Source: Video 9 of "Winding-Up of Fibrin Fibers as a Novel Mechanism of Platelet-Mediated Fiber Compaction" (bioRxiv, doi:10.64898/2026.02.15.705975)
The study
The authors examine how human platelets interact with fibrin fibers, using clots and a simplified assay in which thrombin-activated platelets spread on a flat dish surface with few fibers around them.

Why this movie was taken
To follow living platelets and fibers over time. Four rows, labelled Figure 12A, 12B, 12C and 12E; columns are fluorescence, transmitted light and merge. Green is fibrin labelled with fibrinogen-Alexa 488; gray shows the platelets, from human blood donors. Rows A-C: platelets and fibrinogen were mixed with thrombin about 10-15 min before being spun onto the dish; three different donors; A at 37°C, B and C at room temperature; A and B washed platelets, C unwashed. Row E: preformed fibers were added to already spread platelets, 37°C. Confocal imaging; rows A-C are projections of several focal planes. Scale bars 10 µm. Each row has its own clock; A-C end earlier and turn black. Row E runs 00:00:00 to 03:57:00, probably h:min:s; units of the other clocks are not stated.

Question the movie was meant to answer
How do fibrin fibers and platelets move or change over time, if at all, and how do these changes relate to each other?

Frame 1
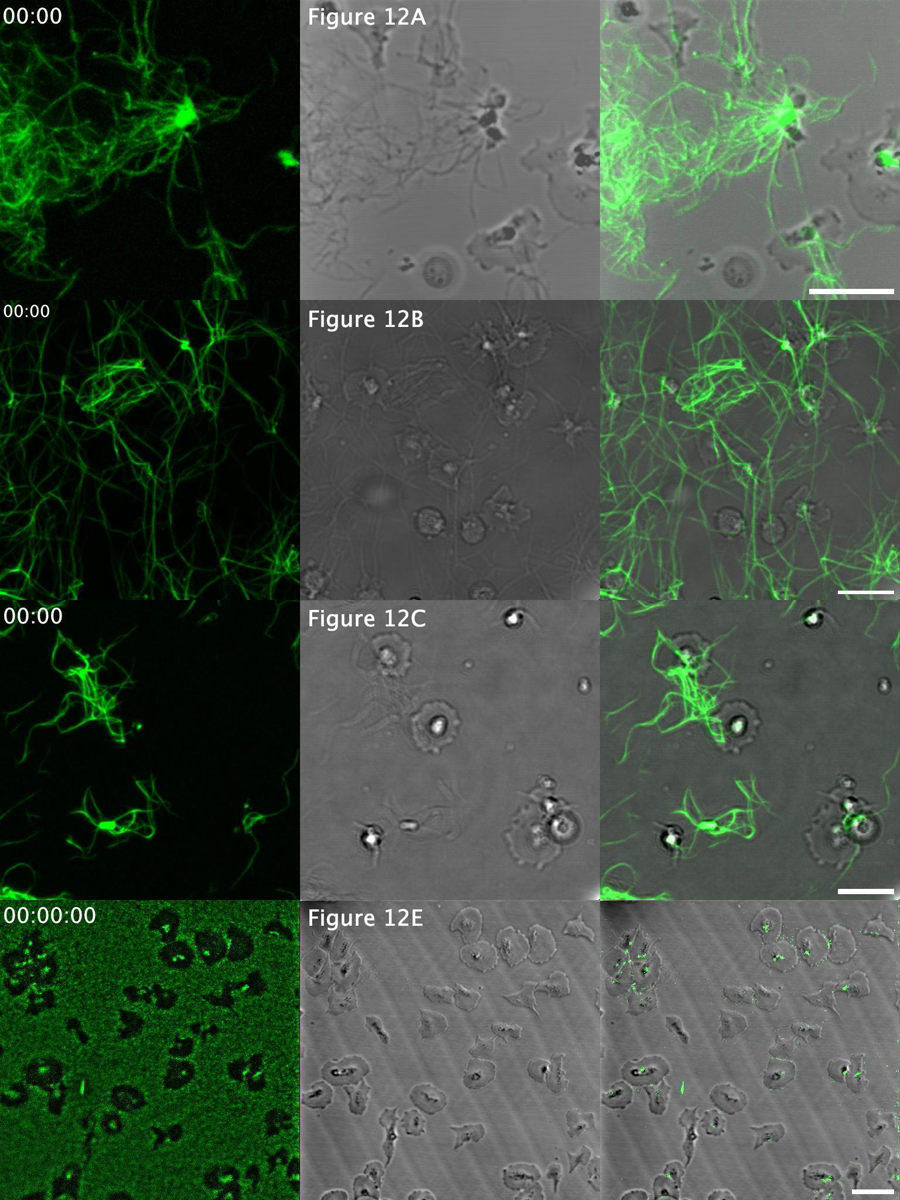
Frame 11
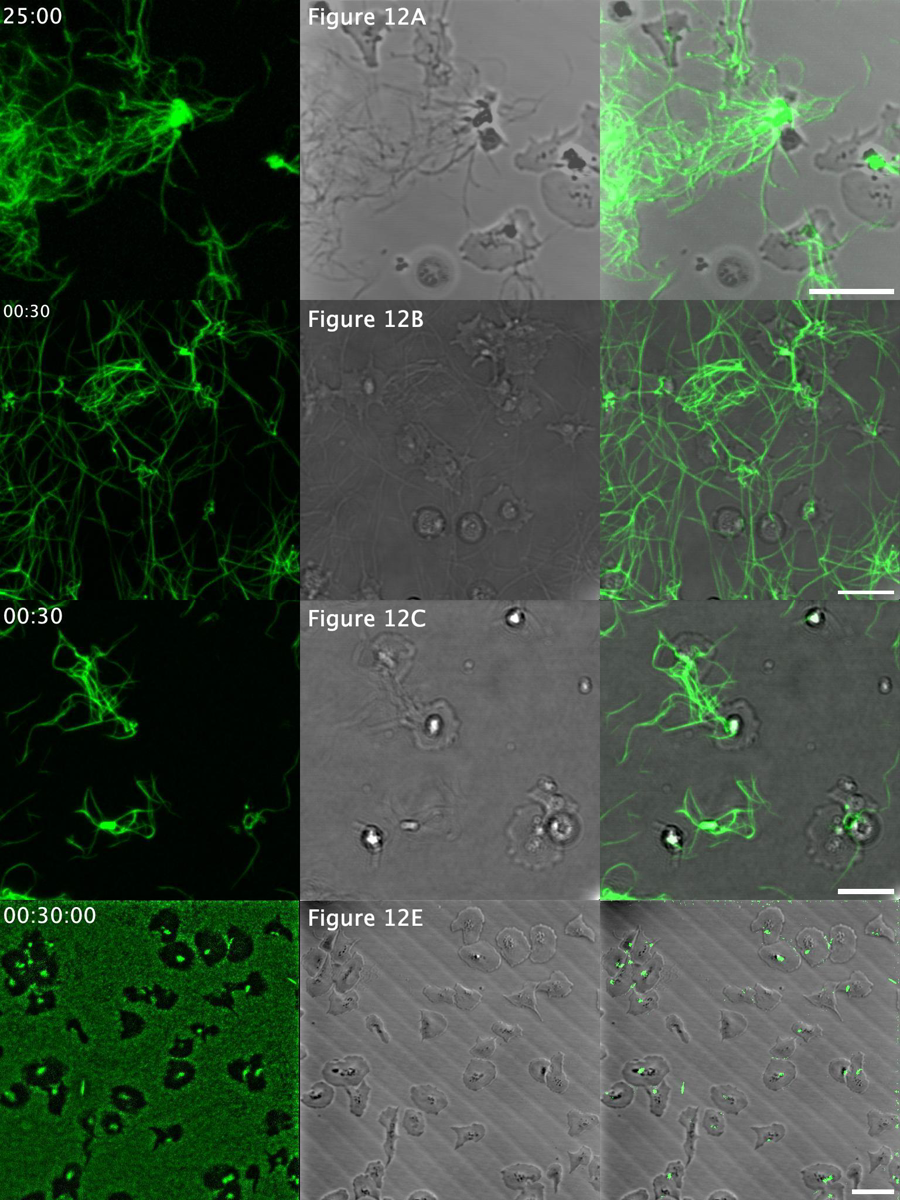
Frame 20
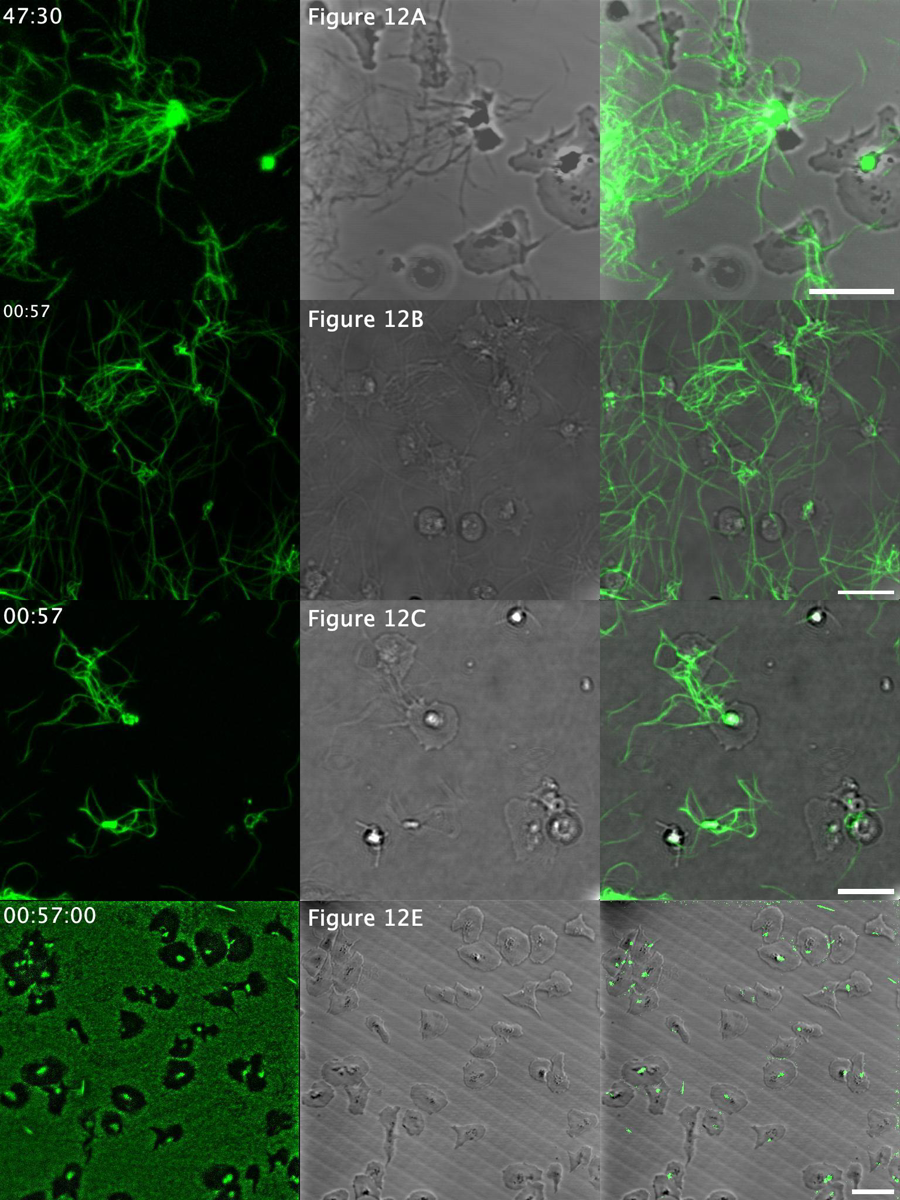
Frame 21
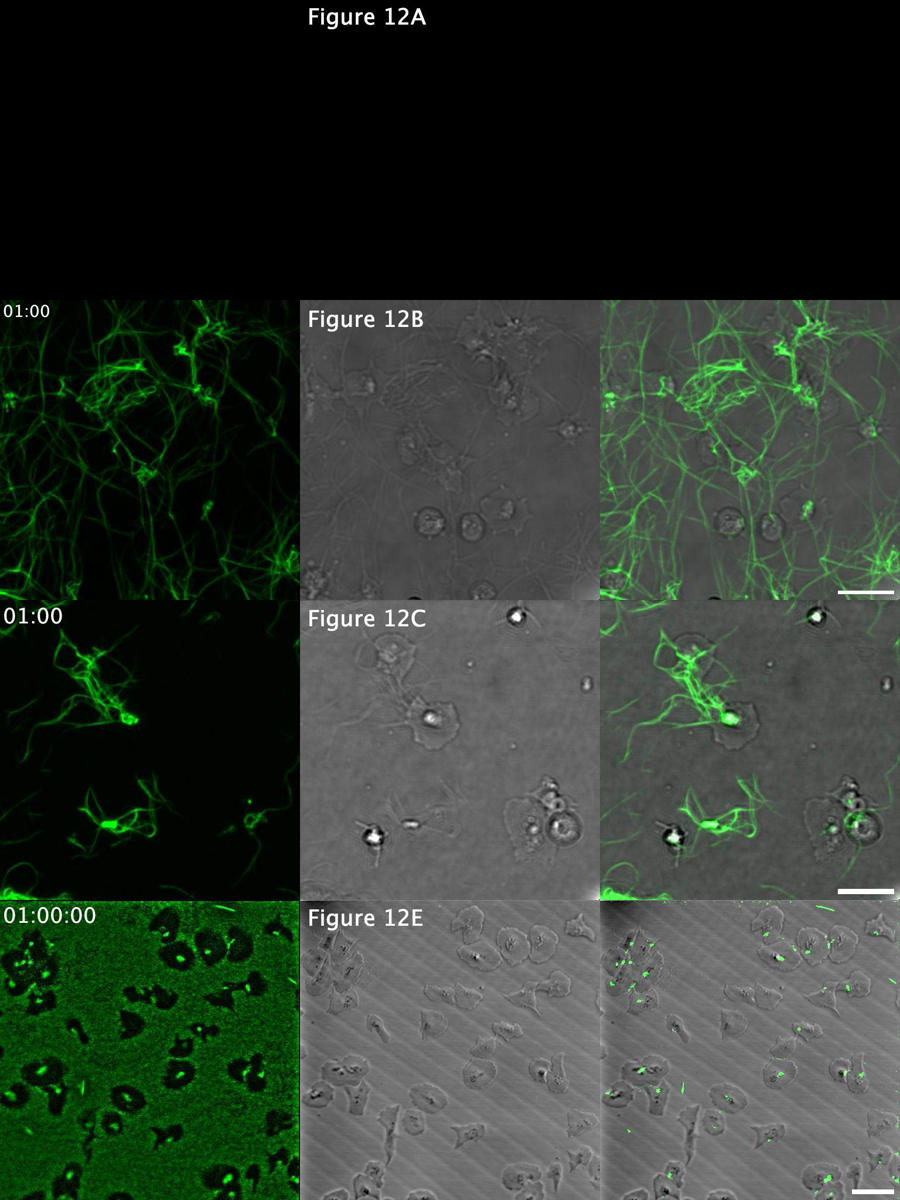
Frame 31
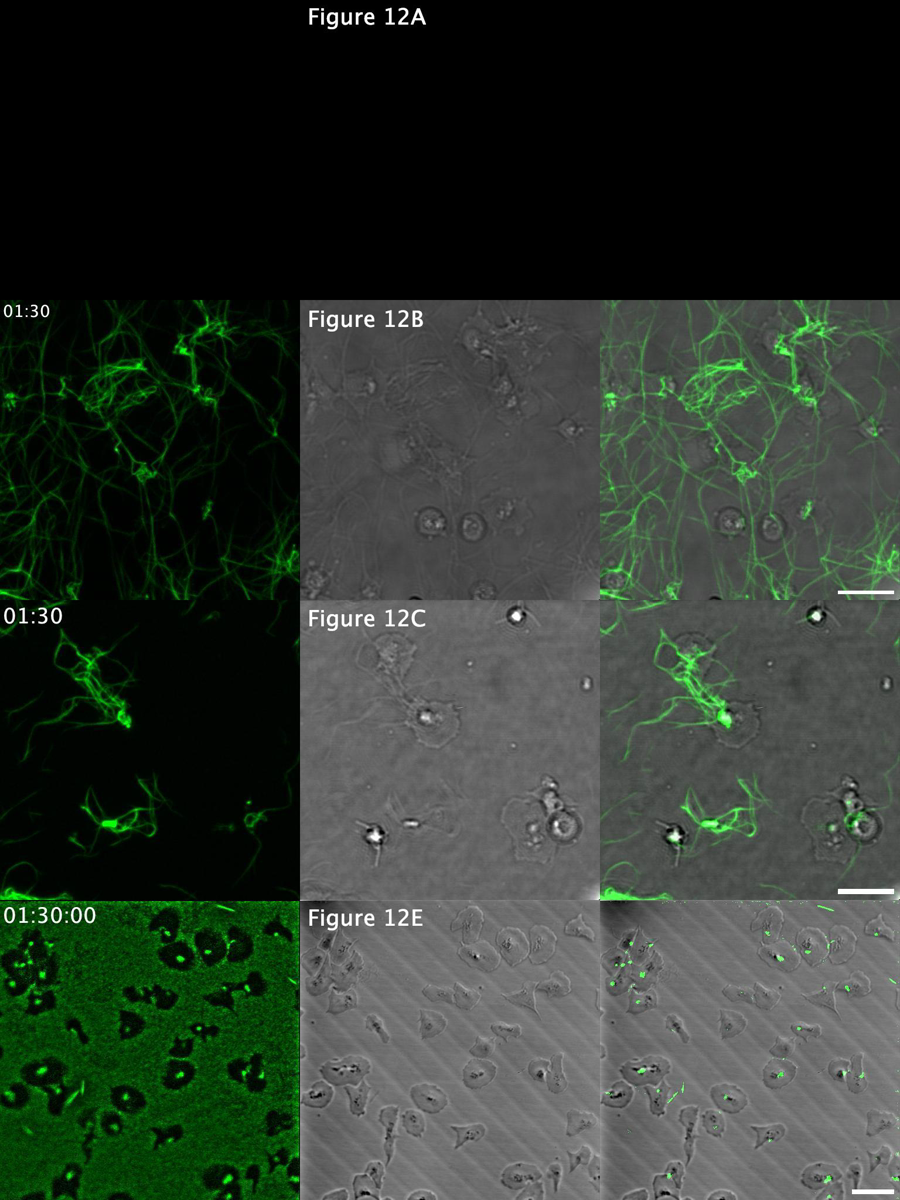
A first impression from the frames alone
A platelet spools loose fiber ends around a fibrin focus instead of only pulling them straight in. Seen: between about 30:00 and 42:30 loose ends swing from one side of the focus to the opposite side, shorten and are absorbed, leaving a compact round deposit. Another attached fiber stays extended. Inference: tangential transport turns pulling into winding, so a small cell could store a fiber much longer than its own radius. The same rotary activity might later turn the packed deposits seen in 12E.

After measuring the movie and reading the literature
Platelet fiber ends swing round a fibrin clump
In one platelet, after a bundle of fibrin fibers comes loose, its free ends swing about a third of a turn around a fibrin clump and shrink towards it; the source paper already shows this event as rotational fiber movement, and true winding is plausible but not proven here.

In row 12A a spread platelet at the right edge carries a bright fibrin clump with a bundle leading off to the right. Between 30:00 and 32:30 the bundle stops reaching the edge of the view, a small piece stays behind, and curved free ends appear below the clump. They then swing clockwise, from 332 deg at frame 13 to 220 at frame 19, and shorten from about 2.5 to 1.3 um while the clump becomes rounder. Angles were taken around the clump, so stage drift is not the cause, and three other foci in the row show no turn; a fourth is ambiguous. The event is real, but it is one of five foci. The ends go about a third of a turn, not to the opposite side, and the remaining fiber, though extended, pivots the other way.

Is this winding? What is missing comes first: no loop is resolved, the clump is clipped so uptake cannot be weighed, two probable refocusing steps occur, and no live myosin block was filmed. The largest step comes at release. In the next two intervals the attachment hardly moves while the trailing end catches up, which looks like relaxation. Only then does the attachment itself travel 48 deg in 7.5 min, too slow for elastic recoil and best read as drag by the cell (inference). Row C offers a better case: fibers are taken up as the cell centre turns about 90 deg. Fixed samples show coils, and blocking myosin reduces them. So partial winding is the leading reading at about even odds, with folding and sliding of a released bundle close behind.

The wider claim is not shown here. Even fully wrapped, the visible arm would make about half a turn, so nothing is learned about storing long fibers. Deposits in row E do turn, one by about three turns, but my automatic count there missed that very deposit and cannot check the authors' numbers. No cell was followed from winding to turning.

The source paper already reports the finding. Its title claims winding-up, its text describes clockwise and counterclockwise movement in this rectangle, and Fig. 12A shows this platelet at five times. It also reports the turning deposits and draws the common swirl. Earlier work described hand-over-hand pulling that compacts a fiber into a knot or coil. What is left is a set of numbers and a caution: in this cell rotational movement is seen, while wrapping is inferred. The opposed motion of two fibers at one clump is a small open detail with ordinary explanations.

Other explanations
1. Release, then viscoelastic relaxation, folding and radial reeling, with the swing caused by sliding of the attachment (about 35%). For: biggest step at release, static base in frames 14-16, arms diverging in opposite senses, no loop resolved. Against: 48 deg of later base motion in one direction. 2. Two platelets pulling on one focus, each its own arm (about 10%). For: the clump lies where two spread outlines meet, and the authors speak of two platelets. Against: only one fibrin focus is resolved. 3. Artefact of drift, refocus, clipping or ends leaving the four planes (about 5% for the whole event). Against: focus-centred angles, three foci that do not turn in the same frames, ordered angle change. Refocus may account for part of the fading at frames 17-18.

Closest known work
Nearest: the source preprint 10.64898/2026.02.15.705975 (opened): same platelet, same interpretation; only the measurements and cautions here are additional. PMC5668372 (passages opened): filopodia pull fibers hand over hand, kink them and compact a fiber into 'a dense fibrin knot or coil'; same endpoint, but longitudinal pulling, no rotation in the passages returned. PMC10449797 (not opened, abstract): model of clot contraction by platelet pulling. PMC6432717 (not opened, abstract): chiral actin swirling in confined fibroblasts, the kind of engine proposed, without extracellular fibers.

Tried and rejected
Mass balance of arm into core: fails, core clipped. Orientation of the dark transmitted-light body: erratic. Row E automatic tracking, first version: 95 detections, many borders and surface marks, unused. Second version, deposits inside platelet footprints: 18 found, 12 trackable, 3 turned more than 90 deg (1 counterclockwise, 2 clockwise), 9 did not, 6 untrackable. It does not reproduce the authors' 15/4/16, but it also missed the deposit at (88,247), which visibly turns about three turns (+1168 deg), so it fails its positive control and is not evidence against their count. Row B crops were too small to judge the rupture event; Fig. 12B shows it. Video 1 does not resolve single-fiber events.

